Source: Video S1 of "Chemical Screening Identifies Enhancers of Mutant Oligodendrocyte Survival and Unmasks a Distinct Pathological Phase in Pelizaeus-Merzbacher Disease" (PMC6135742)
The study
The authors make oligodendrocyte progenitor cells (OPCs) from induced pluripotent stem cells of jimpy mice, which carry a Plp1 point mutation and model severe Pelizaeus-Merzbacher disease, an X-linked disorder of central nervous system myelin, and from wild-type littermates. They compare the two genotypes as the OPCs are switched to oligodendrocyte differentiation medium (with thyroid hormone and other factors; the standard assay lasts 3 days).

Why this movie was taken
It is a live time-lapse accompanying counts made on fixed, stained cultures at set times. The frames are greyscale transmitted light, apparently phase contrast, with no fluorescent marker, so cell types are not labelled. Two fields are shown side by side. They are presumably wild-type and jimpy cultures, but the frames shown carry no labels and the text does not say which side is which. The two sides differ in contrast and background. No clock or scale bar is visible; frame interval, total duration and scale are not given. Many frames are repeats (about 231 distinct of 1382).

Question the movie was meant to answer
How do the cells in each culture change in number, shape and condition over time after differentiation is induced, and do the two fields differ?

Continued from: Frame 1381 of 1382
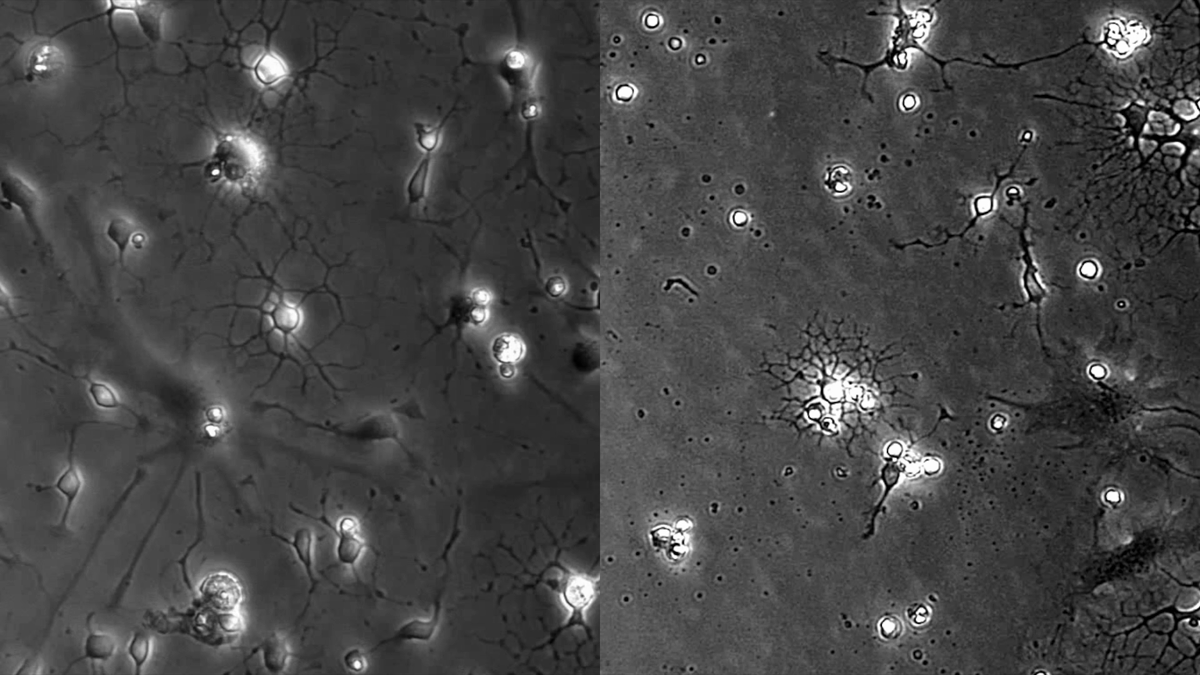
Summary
Differentiation medium pushes OPCs from crawling and dividing toward building arbors and making myelin proteins, including PLP. Misfolded mutant PLP is known to stress the endoplasmic reticulum and kill oligodendrocytes (PMC5323380). At frame 1 both cultures contained mostly simple, progenitor-like cells. Jimpy cells began rounding and fragmenting by frame 175. Losses continued in bursts, with lulls near 721 and 913, and took branched cells (493, 805, 841, 1141) but also a motile bipolar one (883). Corpses accumulated, as expected without microglia. Jimpy survivors were not blocked in outgrowth: the crowned cell and cells at the right edge end with dense, looped meshes. Jimpy division was rare, with probable cases near 61, 655 and 1255. Wild-type cells separated into settled, branched cells and motile progenitors that divided throughout, at least ten times (for example 7, 31, 379, 397, 769, 949, 1219, 1345). Wild-type also lost elaborated cells: a branched cell collapsed near 877, two lacy lower-edge cells degenerated near 1020 and 1210, and the large crowned cell came apart from about 1213.

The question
Partly answered. The fields clearly diverge. Jimpy falls from roughly 30 process-bearing cells at frame 1 to roughly ten by 883 and about the same at 1381, with many refractile corpses. Wild-type starts with fewer cells but keeps a populated field, because division offsets its losses; edge crossings make any net gain uncertain. The difference is therefore more death plus little replacement. Many jimpy cells die after extending processes, which favours failure during maturation over failure to start, but some elaborated wild-type cells die as well, so the pattern alone does not prove PLP toxicity. The movie cannot show cell identity, PLP level or cause of death. It is one field per genotype, with unequal starting density and contrast and no clock, so it illustrates the difference but doesn't quantify it.

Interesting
First, some jimpy cells survive with elaborate meshes (1141, 1381). They may carry less mutant PLP, tolerate stress better, or not be oligodendrocytes. Their persistence is clear; the reason is a guess. Imaging a Plp1 reporter with an endoplasmic reticulum stress reporter, then staining for MBP, would separate these.

Second, wild-type arbors are neither fixed nor safe. One crowned cell drew in its twigs, shifted and grew a sparser arbor (613–721), another compacted and reopened (805–841), and the latter later lost its mesh (1213–1243). Commitment may come later than branching, and late cells may lack trophic support. I am fairly confident of the shape changes, less of stage or cause. Stage reporters for progenitor and myelin genes, with a caspase reporter, would test it.

Third, living cells in both cultures carry corpses for long periods (883, 1291–1381). This could be sticky adhesion or attempted clearance, and it can make a living corpse-covered jimpy cell look dead (943). Carrying is clear, engulfment unproven. Corpses labelled with a pH-sensitive dye, with phosphatidylserine blocked, would distinguish them.

